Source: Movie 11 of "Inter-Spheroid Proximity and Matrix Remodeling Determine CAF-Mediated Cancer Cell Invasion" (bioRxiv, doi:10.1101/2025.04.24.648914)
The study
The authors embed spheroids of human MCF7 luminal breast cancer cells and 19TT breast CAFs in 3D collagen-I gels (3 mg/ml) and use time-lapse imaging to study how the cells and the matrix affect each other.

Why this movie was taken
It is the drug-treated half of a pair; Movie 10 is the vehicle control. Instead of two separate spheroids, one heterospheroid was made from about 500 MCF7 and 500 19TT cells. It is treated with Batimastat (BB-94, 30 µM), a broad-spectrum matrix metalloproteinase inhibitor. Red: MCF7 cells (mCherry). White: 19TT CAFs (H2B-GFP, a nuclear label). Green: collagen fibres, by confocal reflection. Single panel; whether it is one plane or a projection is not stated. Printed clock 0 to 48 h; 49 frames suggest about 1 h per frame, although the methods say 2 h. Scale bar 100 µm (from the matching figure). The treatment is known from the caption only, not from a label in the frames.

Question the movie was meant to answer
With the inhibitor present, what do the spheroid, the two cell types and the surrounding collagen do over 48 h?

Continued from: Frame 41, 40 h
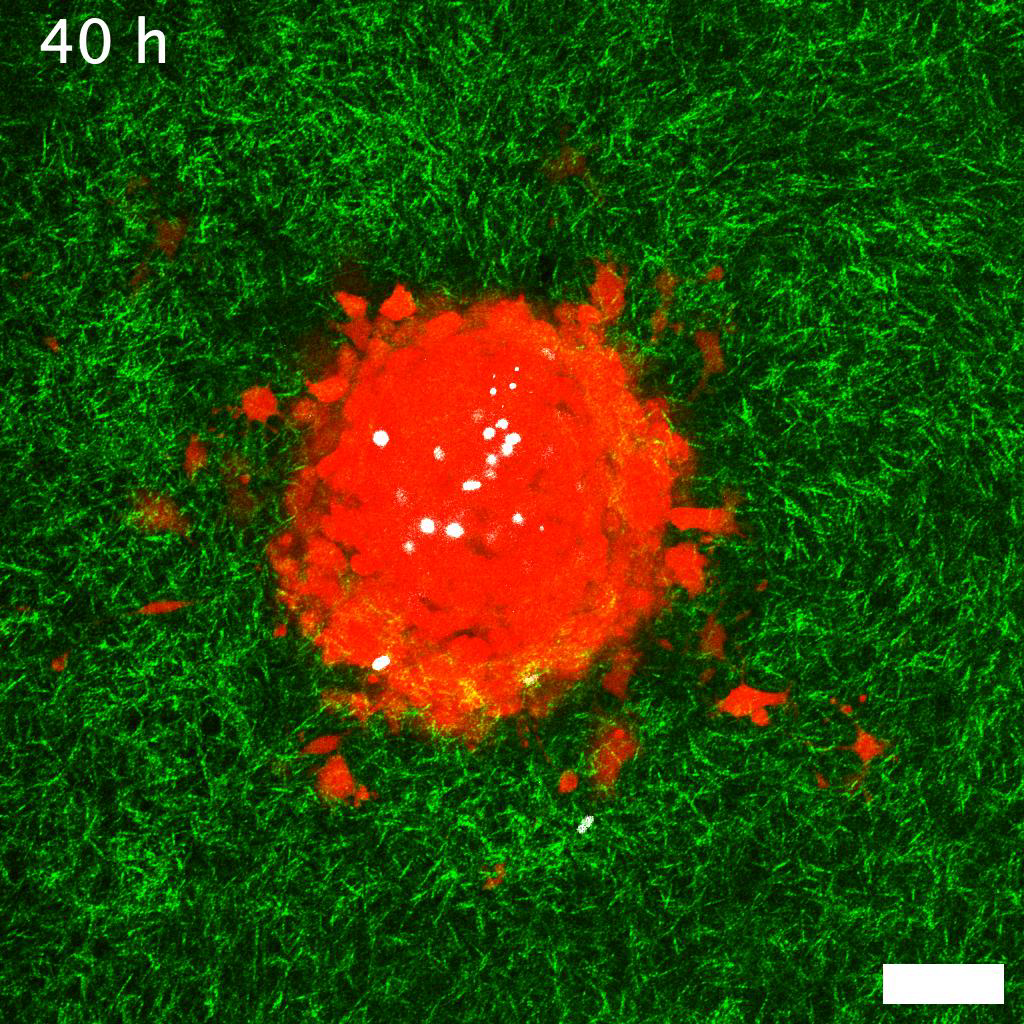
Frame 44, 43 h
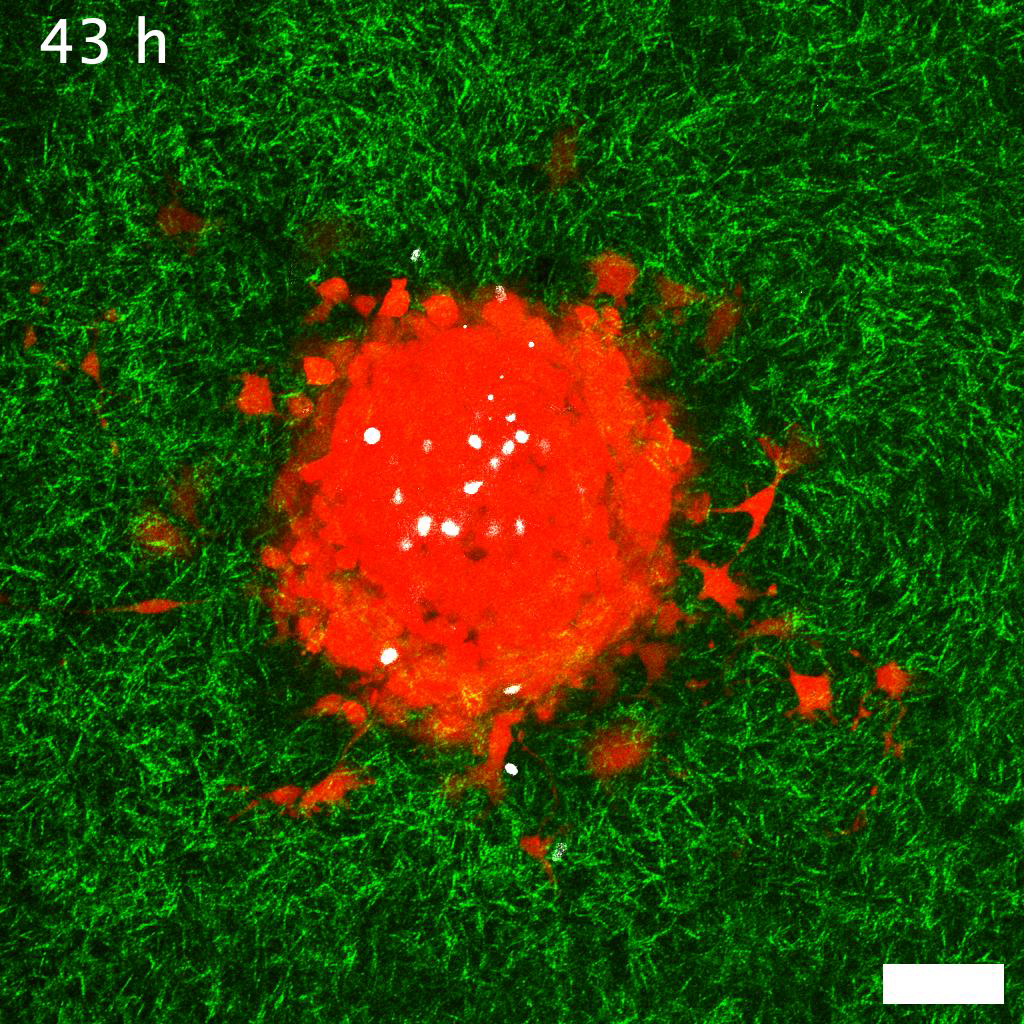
MCF7 cells complete their escape from the right flank, changing from attached projections into separate, branched cells. The two protruding cells there elongate outward by 41 h, narrow near the rim by 42 h, and by 43 h are star-shaped, with thin processes reaching into the mesh. The upper one advances about 30 µm in the last hour, trailing a process toward the spheroid. A protrusion that had shortened thus extends again before its cell leaves. Their shapes suggest they pull on fibres through gaps while contacts with neighbours weaken.

CAF involvement is mixed. No CAF nucleus accompanies these two cells, but below the spheroid an MCF7 body stays within roughly 30 µm of the slow CAF (about 10 µm/h) from 41 to 43 h. An MCF7 projection nearby is already visible at 42 h, before another CAF nucleus appears beside it, which argues against simple leading, though that CAF may have been out of plane. Above the spheroid one CAF nucleus reaches the rim, while a second appears already about 35 µm out in the gel, probably entering the plane there. Core nuclei hardly move. The band of thinned collagen at the rim deepens, with no lasting tracks.

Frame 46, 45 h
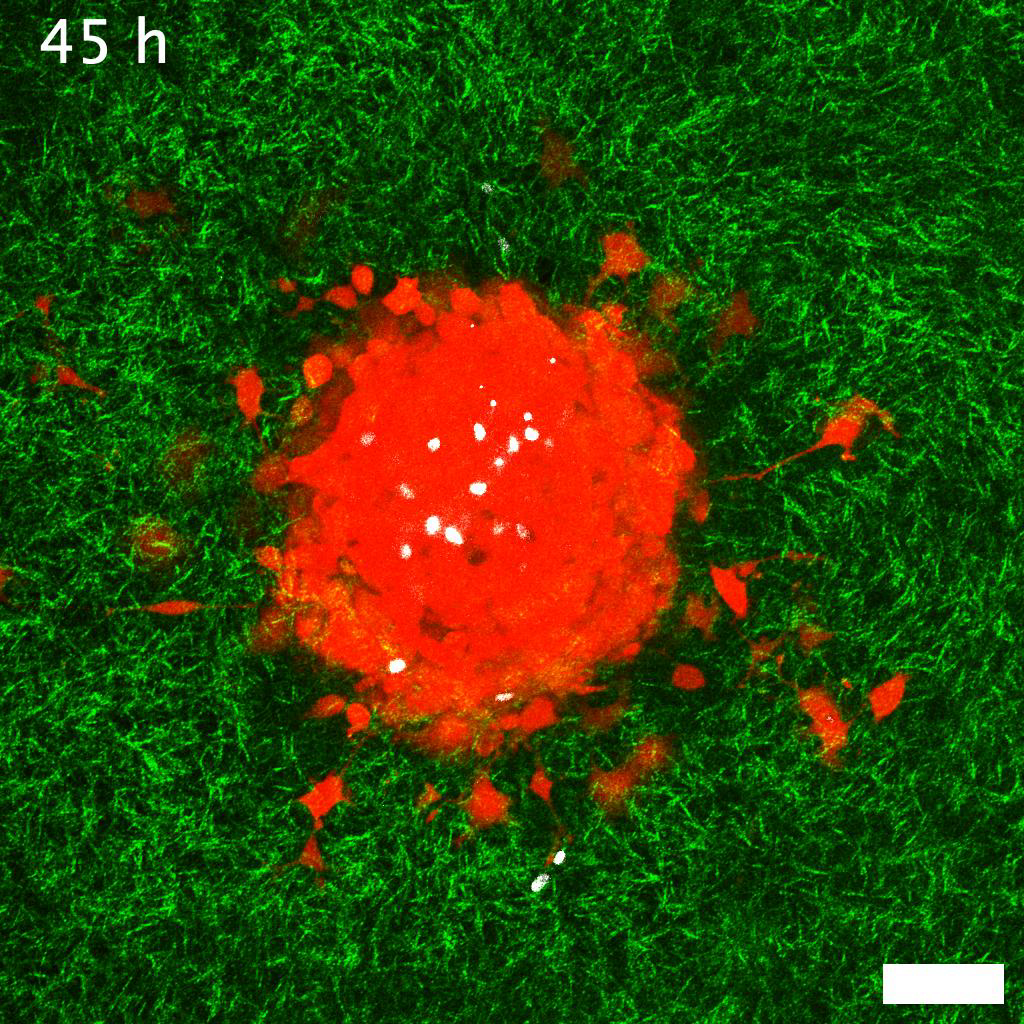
The gel now contains more CAFs, and MCF7 dispersal continues on its own schedule. Of the two CAFs above the spheroid, the outer one keeps crossing the gel at roughly 45 µm/h, partly sideways, to about 80 µm from the rim. The inner one leaves the interface more slowly, reaching about 30 µm. No MCF7 cell accompanies them.

Below the spheroid, a faster CAF, averaging about 40 µm/h, catches up with the slow one and ends within 30 µm of it. It overlaps an MCF7 cell at 44 h. By 45 h that cell apparently lies closer to the spheroid, with a thin process toward the CAF, so contact does not produce simple following. The neighbouring MCF7 projection detaches and advances only about 20 µm/h.

At the right flank, one MCF7 cell moves outward at about 50 µm/h, drawing out a thin tail about 100 µm long whose inner end stays near the rim, so its rear is probably still held by adhesions. Its neighbour extends a long process but stays put, so protruding need not mean advancing. The collagen beside the rim remains thinned on all sides and shows no lasting tracks.

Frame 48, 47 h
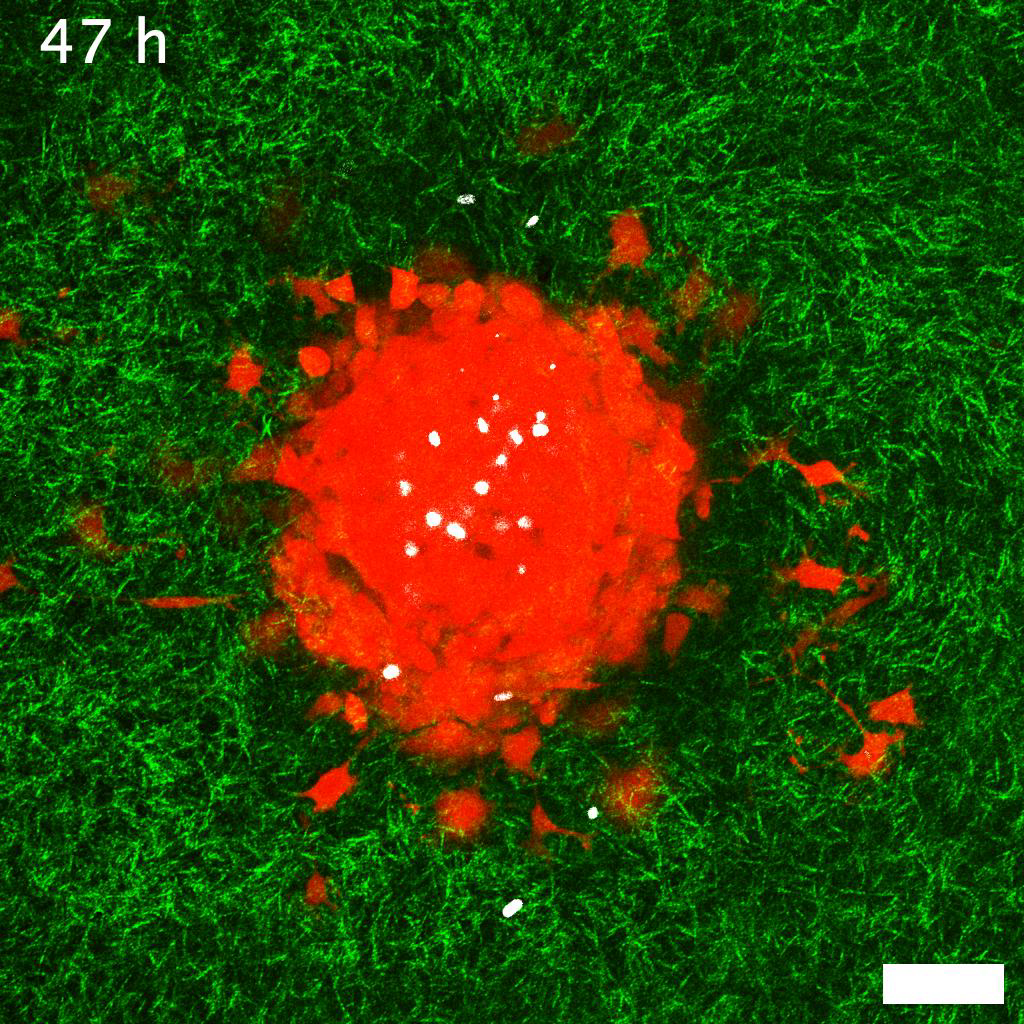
Cells of both types already in the gel keep moving, but much of that movement is no longer outward. Escape under Batimastat now looks more like reversible wandering than a steady advance. The two CAFs below the spheroid part: one moves outward at about 15 µm/h, while the other turns back in the last hour at roughly 40 µm/h. Of the two above, the outer one probably swings back about 25 µm before recovering part of it, and the inner one gains only about 20 µm.

At the right flank, the MCF7 cell that had stayed put moves along its extended process at about 35 µm/h. Its protrusion probably gripped the collagen and pulled the body forward. The long-tailed cell above it stalls, then apparently swings back about 60 µm while the tail's inner end stays fixed, which suggests the tail is an anchor. A crossing neighbour makes its identity uncertain. A rounded MCF7 cell drifts back toward the rim, so outward movement is reversible too.

The zone of thinned collagen around the spheroid is now widest on the right, where dark, fibre-poor spaces lie between the rim and the cells that have left. Fibres are probably displaced or tilted there; shading by cells out of plane, a focus change or residual proteolysis is possible.

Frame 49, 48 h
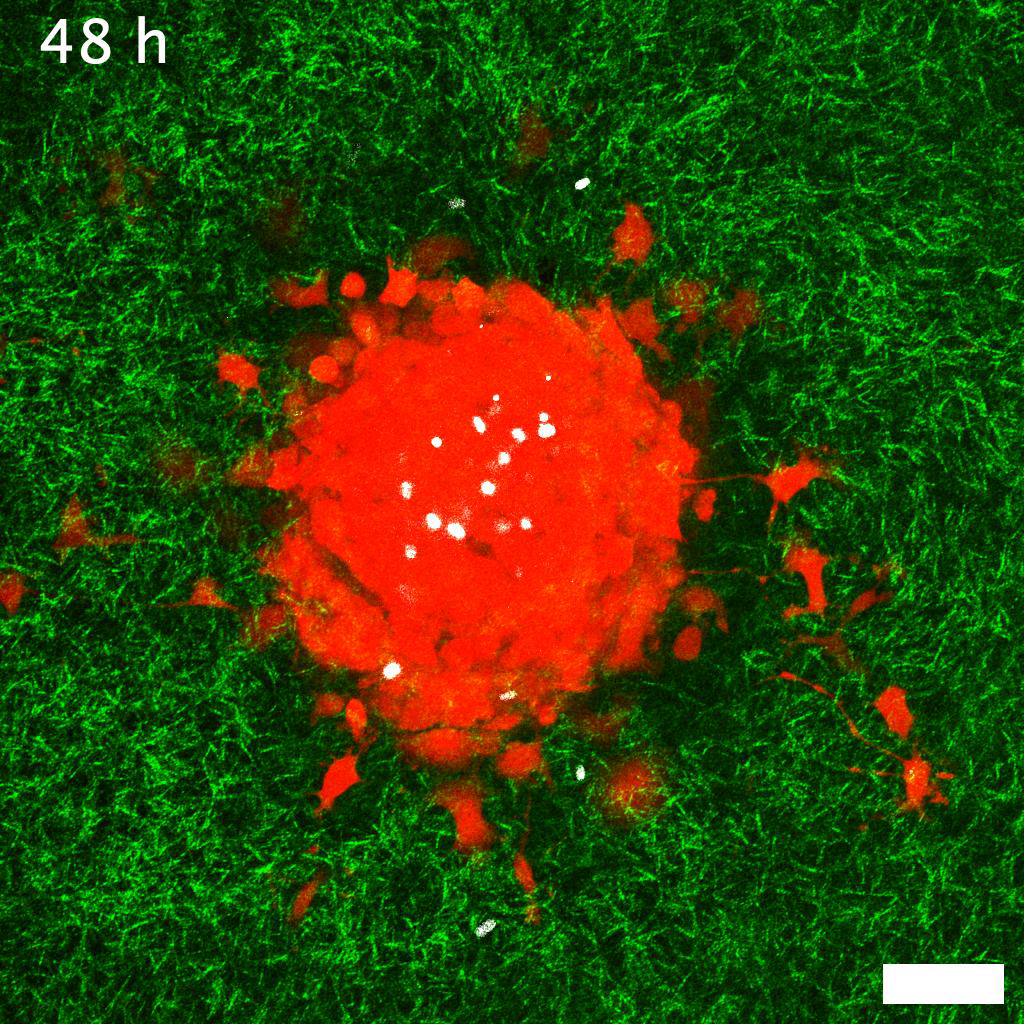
At 48 h, both cell types are still migrating under Batimastat, and each moves both outward and back. Above the spheroid one CAF resumes at about 50 µm/h while its neighbour barely moves. Below, one continues outward at about 27 µm/h and the other returns at about 34 µm/h, as an MCF7 cell nearby elongates and advances away from the spheroid, so these two are not following each other.

At the right flank, the long-tailed MCF7 cell slips back another 25 µm or so as its tail straightens to the rim, which supports anchorage under tension. Farther down, another moves outward at about 44 µm/h, trailing a process over 100 µm long.

Core nuclei hardly move, and the main mass remains largely cohesive, about 360 µm across. Collagen stays thinned all round the rim, most on the right, without lasting radial tracks. If inhibition held, escape probably relied on squeezing and pulling through existing gaps. In the study's vehicle movie a spheroid of the same starting size reaches about 610 µm, so expansion of the mass is much smaller here. With one spheroid of each, this suggests restraint by the inhibitor but does not prove it.

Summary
MCF7 cells and CAFs begin as one compact spheroid about 300 µm across, embedded in dense collagen. Batimastat should block metalloproteinase cutting while leaving actomyosin contraction and squeezing through pores available. CAFs move first: they reach the rim by 6 h, crawl along the cell–matrix interface by 12 h, and enter the gel from about 15–18 h. Two early escapees then cross the field in stop-and-go runs of up to about 50 µm/h. MCF7 cells stay cohesive with small buds until about 26–27 h, when they extend into the collagen on the left flank. By 36 h single cells and small groups are separate around much of the spheroid, including the right flank, and by 43 h many are branched or spindle-shaped. From 45 to 48 h cells of both types move outward and back, sometimes trailing long processes. The main mass remains cohesive and enlarges modestly, to about 360 µm. Many CAF nuclei stay nearly immobile in the core, where small H2B-GFP fragments suggest some die. The collagen passes through two phases: until about 36 h it is drawn slowly inward from all sides, nearly 20 µm in total over the movie, and brightens near the rim by about a fifth; from about 30–36 h it thins all round the rim. No lasting radial tracks form.

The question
With the inhibitor listed, CAFs still enter the gel (18 h frame) and MCF7 cells still disperse later, mostly as single cells or small groups (36, 43 and 48 h). Escape and collagen pulling therefore persist, but compared with the vehicle movie (Movie 10) they are weaker or later. Both spheroids start near 292 µm; by 48 h the vehicle mass is about 610 µm across, against 360 µm here. Vehicle MCF7 cells extend from about 12–13 h rather than 26–27 h, a CAF is already outside by 6 h, and collagen moves inward about 6–8 µm per 6 h in the first 18 h, against 1–3 µm here. This suggests that the inhibitor delays MCF7 outgrowth and limits expansion without abolishing escape. One spheroid of each cannot show how typical this is; reduced viability could contribute, and nothing here confirms enzyme inhibition. CAF guidance also remains uncertain, because only nuclei are labelled and cells leave the plane.

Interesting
1. MCF7 cells, normally cohesive, escape as branched single cells, often without a visible CAF nucleus in front. The study's untreated MCF7-only spheroid, though smaller, stays cohesive for 48 h, so CAFs probably promote dispersal, perhaps through secreted signals or by straining the matrix. I am confident of the shapes, not the cause. Test with E-cadherin and vimentin staining, inhibitor-treated MCF7-only spheroids of equal size, CAF-conditioned medium, and a whole-cell CAF label in 3D.

2. Cells cross 3 mg/ml collagen under a broad inhibitor, some with short, oval nuclei. In HT1080 cells a similar inhibitor nearly abolished motility at 2.5 mg/ml but only halved invasion distance at 1 mg/ml (PMC4589685), and inhibition makes nuclei deform more in tight pores (PMC6627020). Either wide gaps exist here or inhibition is incomplete. MCF7 cells can also move along long processes or swing back on them (47–48 h), as if on load-bearing anchors; a crossing neighbour confuses one track. Test with pore-size measurement, a cleaved-collagen antibody, faster 3D imaging, laser cutting of processes and myosin II inhibition.

3. Collagen is first drawn inward, then thins around the whole rim, most on the right, while inward movement slows. Pulling is probably by CAFs, since collagen around the MCF7-only spheroid hardly moves. The thinning may be displacement or tilting of fibres by spreading cells, shading by cells out of plane, or residual proteolysis; similar near-rim thinning occurs in the vehicle movie, but earlier. I am confident of the two phases, not of the cause of thinning. Test with fluorescent collagen, embedded beads and a cleaved-collagen antibody.

